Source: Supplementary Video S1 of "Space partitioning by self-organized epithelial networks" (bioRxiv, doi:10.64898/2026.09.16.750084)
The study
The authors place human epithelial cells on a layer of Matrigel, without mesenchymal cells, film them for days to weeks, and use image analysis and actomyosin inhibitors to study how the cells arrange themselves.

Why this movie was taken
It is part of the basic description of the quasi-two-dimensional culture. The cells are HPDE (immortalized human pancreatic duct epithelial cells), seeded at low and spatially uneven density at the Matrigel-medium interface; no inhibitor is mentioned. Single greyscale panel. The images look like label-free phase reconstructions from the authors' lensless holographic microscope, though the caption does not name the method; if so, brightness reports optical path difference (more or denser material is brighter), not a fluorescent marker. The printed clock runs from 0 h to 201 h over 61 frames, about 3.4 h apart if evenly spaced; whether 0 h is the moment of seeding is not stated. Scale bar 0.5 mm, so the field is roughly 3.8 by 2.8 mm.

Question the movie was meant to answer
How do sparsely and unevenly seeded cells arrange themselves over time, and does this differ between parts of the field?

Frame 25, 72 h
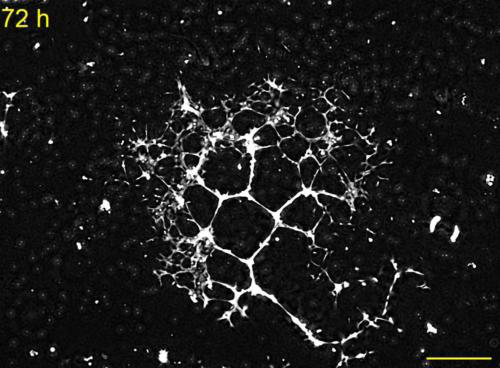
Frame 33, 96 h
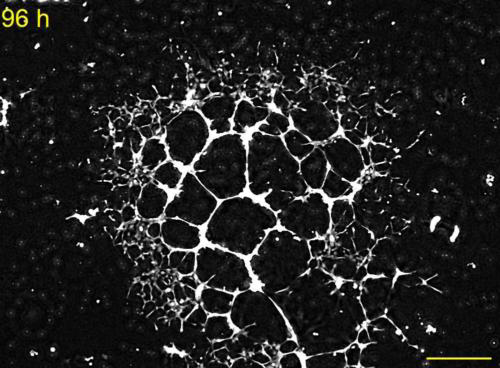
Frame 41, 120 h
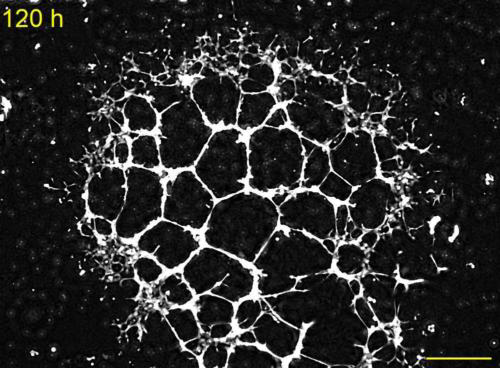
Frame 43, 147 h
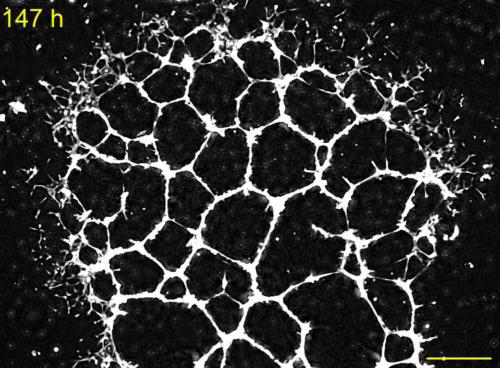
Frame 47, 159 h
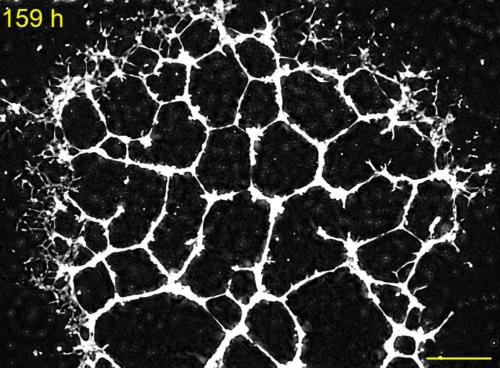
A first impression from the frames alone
Rim cells scatter and fill ground, but large interior openings are almost never recolonised. Throughout, rim cells occupy bare gel as short separate cells and fine mesh. Cells bordering interior openings, on equally open-looking ground, remain in cords with short spurs. Openings such as the central one stay empty for more than 100 h, and later bridges are single strands, not fine mesh. The stranded left cluster changes shape but does not seed new mesh in about 40 h. Inference: cells may switch from a dispersive to a cohesive state as cords mature, or openings may be made unsuitable by gel thinning, tension, matrix removal or local inhibitory signals. The notes describe maturation but not this inside-outside difference in behaviour.

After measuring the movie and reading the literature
Emptied network openings stay empty while rim spreads
In one culture of pancreatic duct cells on soft gel, scattered rim cells keep filling new ground, while none of 23 large openings inside the older network was refilled with fine mesh over 54 hours, for reasons this movie cannot settle.

Pancreatic duct cells seeded sparsely on Matrigel spread as a colony with a loose, finely meshed rim and a core of thick cords around polygonal openings. The first reader noticed that rim cells fill bare gel while openings stay empty. In this one culture, measurement confirms it. The cause is untested: no cells were tracked, no gel was imaged, and the indirect inhibitor evidence is mixed.

Of 23 large openings followed for 54 h, none filled with fine mesh; one split, five merged, six collapsed and eleven stayed intact. Artificial strands were detected in all 23. For gel empty at one time and 78-117 um from the network, about 1.5% inside openings was occupied 24 h later, against 19-28% outside. Measuring distance to any cell leaves 1.4-1.5% against 9-17%, although nearby cell mass is three to four times greater inside. Next to cords the contrast is small. New fine mesh is about twenty times rarer inside. Outside gel is not always filled: from 96 h, half of the nearer band stayed empty to the end.

One premise needs correcting. Much opening ground had been crossed by cells and then vacated: 59-73% of its area by a strict count, but only 51-63% of the deepest gel. So emptied ground is common, though part of it may never have been reached. The probable 'stranded cluster' is the leftover of a broken strand, possibly dead.

My preferred explanation is contractile coarsening, at about even odds: joined cells under tension are drawn together and rarely leave cords. A uniformly seeded culture loses its scattered cells without any rim, and blebbistatin and Y27632 leave smaller openings. Against it, Y27632 did not increase refilling near cords and ML7 reduced it; only blebbistatin increased it. Between 96 and 123 h, splits equalled mergers. Gel alteration, a change of cell state, and a shortage of loose cells remain possible.

The paper describes the wave, thick core, pruning, tension and domain splitting; Fig. 1B shows this experiment. In the parts I read it does not compare refilling inside and outside. The nearest paper I opened already shows cell-free holes that grow and merge on Matrigel, epithelial carcinoma cells included, through contraction and gel failure. What is left as new is the matched-distance comparison and the earlier crossing of much of the opening ground, in one culture. Fresh cells placed in openings and on bare gel would separate changed gel from changed cells.

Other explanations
1. Gel in openings thinned, torn or altered (about 20% as main cause; may act with tension). For: more than half of opening ground had been crossed; faint traces where a spur retracted; a published study treats such holes as failed cell-gel material. Against: spurs and single strands still cross; about 37-49% of deep opening gel has no strict record of cells. Missing test: comparing refilling of crossed and uncrossed gel within openings was not run; gel was not imaged.
2. A cell-state switch from dispersive to cohesive (about 15%). For: mature cords polarise and form lumens (Fig. 1B); scattered cells disappear with time in S2. Against: contact alone could give this; no rim-versus-core marker.
3. Fewer available loose cells inside. Total nearby cell material is 3-4 times higher inside, but loose cells are fewer, so this overlaps with the preferred explanation and is not excluded.
4. Thin flat cells missed by the phase display (<10%). Gain 3 shows grey patches beside some late cords but no filled opening; Fig. 1B centre shows textured material of unknown nature in some openings, which counts for this rival.
5. Local inhibitory signal: no evidence either way.

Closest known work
Nearest, opened by passages: PMC6834294. Same: endothelial, fibroblast and epithelial carcinoma cells on Matrigel form cords around cell-free holes that enlarge and merge; narrow strands break and retract; no multicellular sprouting; contractility is central; holes proposed as failed cell-gel material. Differs: hours to a day, dense seeding, no expanding rim. Left as new: the matched-distance comparison of openings and rim in one slow epithelial culture, and the finding that much opening ground had already been crossed.
Also opened by passages: PMC8257581, epithelial cells leave footprints that attract them back; a contrast, but single cells on printed fibronectin.
Abstracts only: PMC6327038 and PMC4133044, matrix remodelling and mechanical feedback in endothelial networks.

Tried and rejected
Drift, repeated frames and threshold do not explain the contrast, nor does total nearby cell material. A strict search for splits lasting >=12 h found none but had no positive control, so the endpoint test is used. Frame-to-frame splits and mergers (37 and 43) largely reflect strands flickering at threshold and are not used. S2 refilling falls with time mainly at 8-12 px (22% from 40 h, 6% from 70 h) but stays at 23% at 2-4 px; its panel is binarised at another scale. S6 inhibitor refilling is mixed, so it is not used as proof of tension. S4 was opened but not examined and S5 could not be opened. No test of crossed against uncrossed gel was run.

